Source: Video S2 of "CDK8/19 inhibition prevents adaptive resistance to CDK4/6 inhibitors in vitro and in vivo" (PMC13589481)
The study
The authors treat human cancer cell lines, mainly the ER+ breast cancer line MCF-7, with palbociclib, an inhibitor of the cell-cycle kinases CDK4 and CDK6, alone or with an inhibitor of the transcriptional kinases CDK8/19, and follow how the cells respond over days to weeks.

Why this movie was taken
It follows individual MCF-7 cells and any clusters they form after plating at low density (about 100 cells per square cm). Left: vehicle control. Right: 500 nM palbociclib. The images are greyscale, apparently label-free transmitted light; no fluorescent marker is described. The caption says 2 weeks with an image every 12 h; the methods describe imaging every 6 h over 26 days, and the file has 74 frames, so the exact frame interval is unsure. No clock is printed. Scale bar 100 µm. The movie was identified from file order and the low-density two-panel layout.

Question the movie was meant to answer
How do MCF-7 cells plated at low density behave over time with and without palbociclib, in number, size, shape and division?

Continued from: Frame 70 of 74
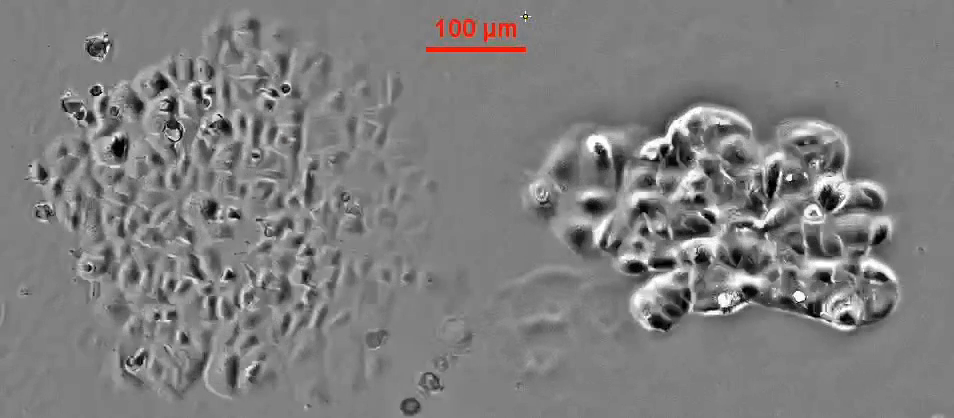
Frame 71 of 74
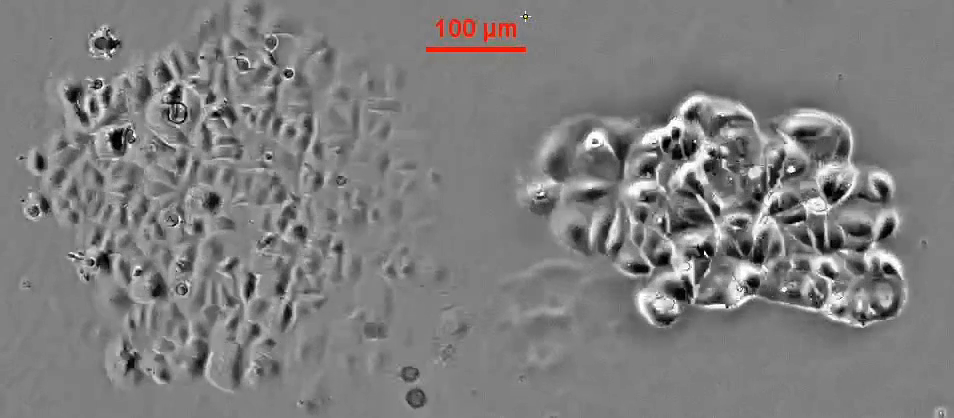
The treated cluster still behaves as one linked epithelium, advancing slightly while tension shifts among its cells. Its main body widens only from about 355 to 365 µm, and the lower corner farthest from the solitary cell bulges outward. Long refractile borders now cross its middle, probably where neighbouring cells thicken or contract along shared junctions; newly visible borders alone do not show division. The two refractile bodies near the lower rim have largely gone after lasting several frames, leaving granular remnants without clear daughter pairs. That duration and ending fit dying cells or collapsing vacuoles better than mitosis. The body higher in the cluster persists.

The solitary treated cell stays compact, dark and granular against the nearest lobe. It has neither divided nor re-spread, consistent with continuing arrest, though early death remains possible.

In the control, rounded cells again turn over inside the colony, consistent with asynchronous mitosis. The detached body becomes knobbed again and remains unspread, further favouring death, while some loose bodies shift or disappear, as unattached cells would.

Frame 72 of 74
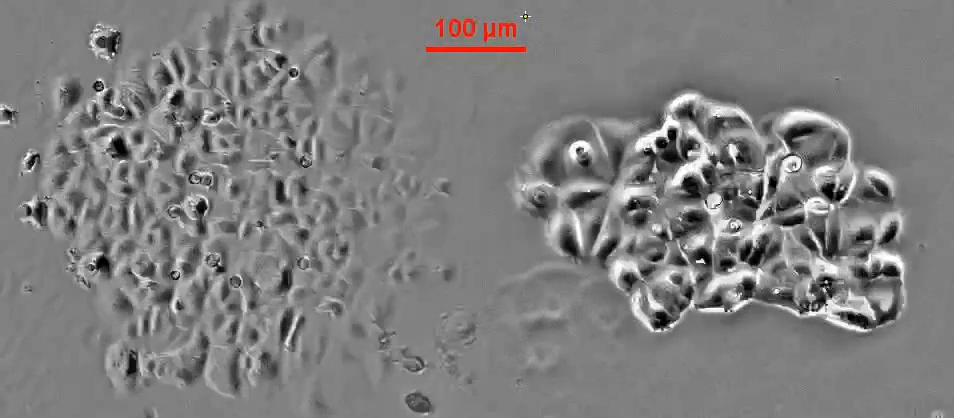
The treated cluster shifts tension among linked cells rather than expanding. Its right-hand limit barely moves, while the long refractile borders through its middle soften or break up, so the junctional contraction I suggested was probably temporary. The lower corner nearest the solitary cell changes from a dome holding a round body into a broader wedge with several internal borders, probably a few cells re-spreading. Three refractile round bodies, roughly 12–20 µm across, become distinct inside the cluster. They could be mitotic, but vacuoles or dying cells on top are also possible, and none shows a daughter pair. An older round body nearby persists, so rounding alone still cannot count divisions.

The solitary treated cell becomes less dark and granular, with a small ring-like centre inside a thin margin that now blends with the neighbouring lobe. Partial re-spreading fits and weakens early death; it remains undivided.

In the control, many rounded cells change places, and a touching pair appears near the centre, possibly newly divided sisters. The detached body remains unspread, and more loose bodies lie outside the colony, so shedding probably accompanies proliferation.

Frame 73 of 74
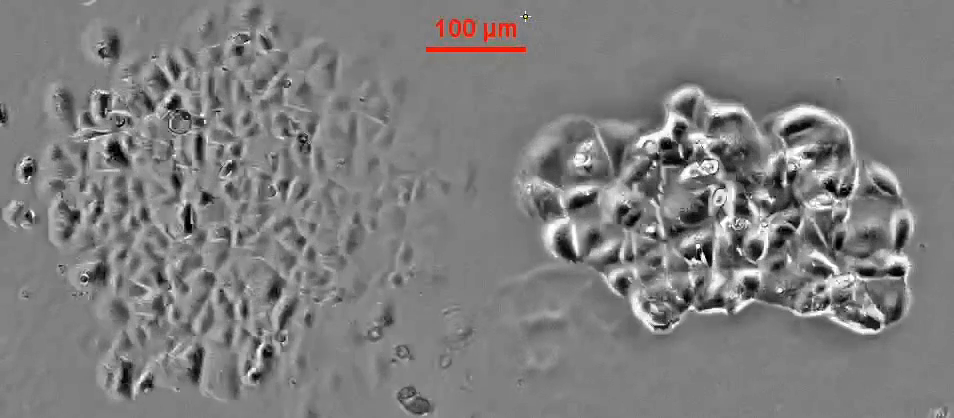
The treated cluster is rearranging internally without measurable expansion, staying about 390 µm across. Two of the three newly noted round bodies remain near their earlier places, one now oval and one granular, while the third, near the large dome, has lost its distinct round form. A refractile body with a tapered partner appears close by; this could be a dividing cell, but two neighbours squeezed together or a dying cell would look similar. In the lobe nearest the solitary cell, another round body breaks into a small cluster of granules, which favours fragmentation over mitosis.

The solitary cell's ring-like centre is no longer distinct. A flattened, dark, angular cell now lies within about 10 µm of its last position, bounded by a border with the lobe. It is probably the same cell, spread against the cluster and taking on the shape of a joined epithelial cell, with no daughter resolved.

In the control, the touching pair and many rounded cells give way to other rounded cells, consistent with asynchronous mitosis. The detached body becomes smoother and broader, which weakens my earlier reading that it was dying. Some peripheral bodies shift several micrometres farther out, as poorly attached cells would.

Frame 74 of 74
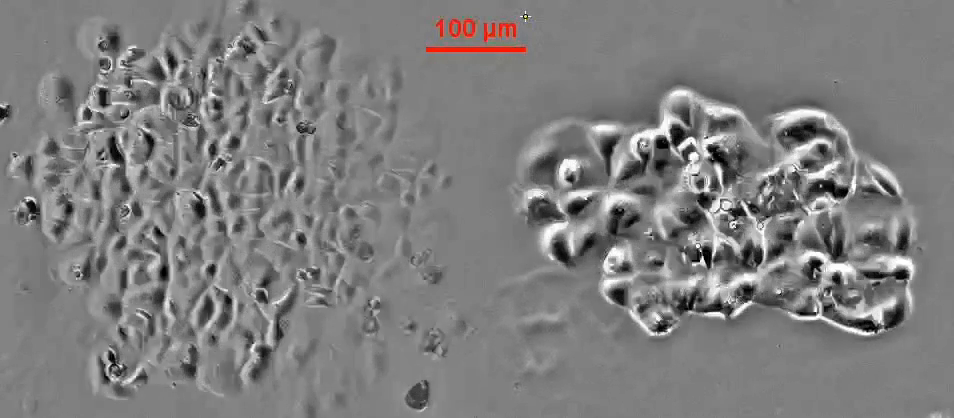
The treated cluster ends the movie rearranging under tension rather than expanding, staying about 395 µm across. The cleft between its lower edge and the lobe that met the solitary cell deepens, as local contraction between joined cells would produce. The lobe's granules give way to one smooth oval body, which weakens my fragmentation reading. The possible dividing pair and its oval neighbour are replaced by a chain of small refractile bodies without clear daughters, so vacuoles or dying cells now look likelier than division. The angular cell at the solitary cell's place sharpens into a wedge fitted against its neighbours, so that cell has probably joined the cluster alive and undivided.

In the control, rounded cells turn over again, fitting mitosis. The detached body stays smooth and broad inside a faint, wide margin, so it has probably re-attached and its death looks less likely. The dense teardrop beyond the opposite margin is one of the loose bodies.

The two colonies now span similar widths, but the control packs in many more, smaller cells. Palbociclib therefore probably held back division more than growth, mostly as an early delay, and incompletely: one lineage escaped, while few others could be followed.

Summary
MCF-7 cells use cyclin D–CDK4/6 to start inactivating Rb and enter S phase; palbociclib blocks this step but not biosynthesis. The second frame repeats the first. At 6–12 h per frame the movie spans about 18–36 days; the caption's two weeks would mean about 4.7 h per frame.

The control built a colony of roughly 10 cells by frame 13 (3–5.5 days), 35 by frame 23 (5–10.5 days), 130 by frame 59 (14–28.5 days) and perhaps 180 by frame 74. One body became three or four cells between frames 4 and 5, too fast for division alone, so the founder was probably several cells or images are missing. Asynchronous rounding fits mitosis, with some shedding and probable death.

Under palbociclib, one pair became four cells early, probably finishing a committed cycle. One daughter rounded and vanished by frame 17, a second reached the field edge, and a third was lost by frame 33. The last stayed undivided until the cluster reached it near frames 70–73, and probably joined it. The other founder body, possibly already several cells, reached about 10 compartments by frame 33 (8–15.5 days) and 35 by frame 62 (15–30 days). It widened to about 395 µm by frame 74 as a cohesive mass that alternately contracted and spread. Escape from G1 arrest probably explains this, though spreading added area and no division was clearly resolved.

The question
Partly answered. Control cells multiplied into a broad, loosely packed colony of small cells (frames 13–74). Palbociclib-treated cells were fewer, apparently larger and more refractile, tightly clustered and dome-shaped (frames 43, 64, 74). One treated lineage lost most of its cells and its survivor looked arrested, while another probably proliferated late.

By rough counts, the treated cluster reached 10 cells about 20 frames after the control, then grew at a rate similar to the control's later rate. From frame 33 to 74 its area rose at least fivefold, against about 2.6-fold for the control. The shortage therefore looks more like an early delay than steady slowing. Three starting groups, unequal focus, hidden borders and the uncertain interval prevent reliable division rates or cell sizes.

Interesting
1. Neighbouring treated lineages diverged: one dwindled to an arrested cell, one expanded. Pre-existing CDK2 activity, later adaptation or support from cluster contacts could explain this. The divergence is fairly certain, its cause unknown. Track many founders with CDK2 and nuclear reporters, plate singles against clusters, and re-expose escaped cells to drug.

2. The treated cluster repeatedly mounded and flattened without breaking apart (frames 43–49 and 55–74), while control cells dispersed. Stronger junctions or actomyosin tension could hold drug-treated cells together. Reversibility is well supported; a drug effect is not, because there is only one cluster. Compare many colonies using E-cadherin and phospho-myosin imaging, ROCK inhibition and E-cadherin blockade.

3. Control growth slowed well before the colony filled the field: about 5–6 frames per doubling between frames 13 and 23, but nearly 20 between frames 23 and 59. Crowding, depleted medium or cell loss could contribute. My confidence is low to moderate because counts are approximate and frame spacing may be uneven. Nuclear tracking, EdU and death dyes, with medium refreshed or not, would separate these causes.

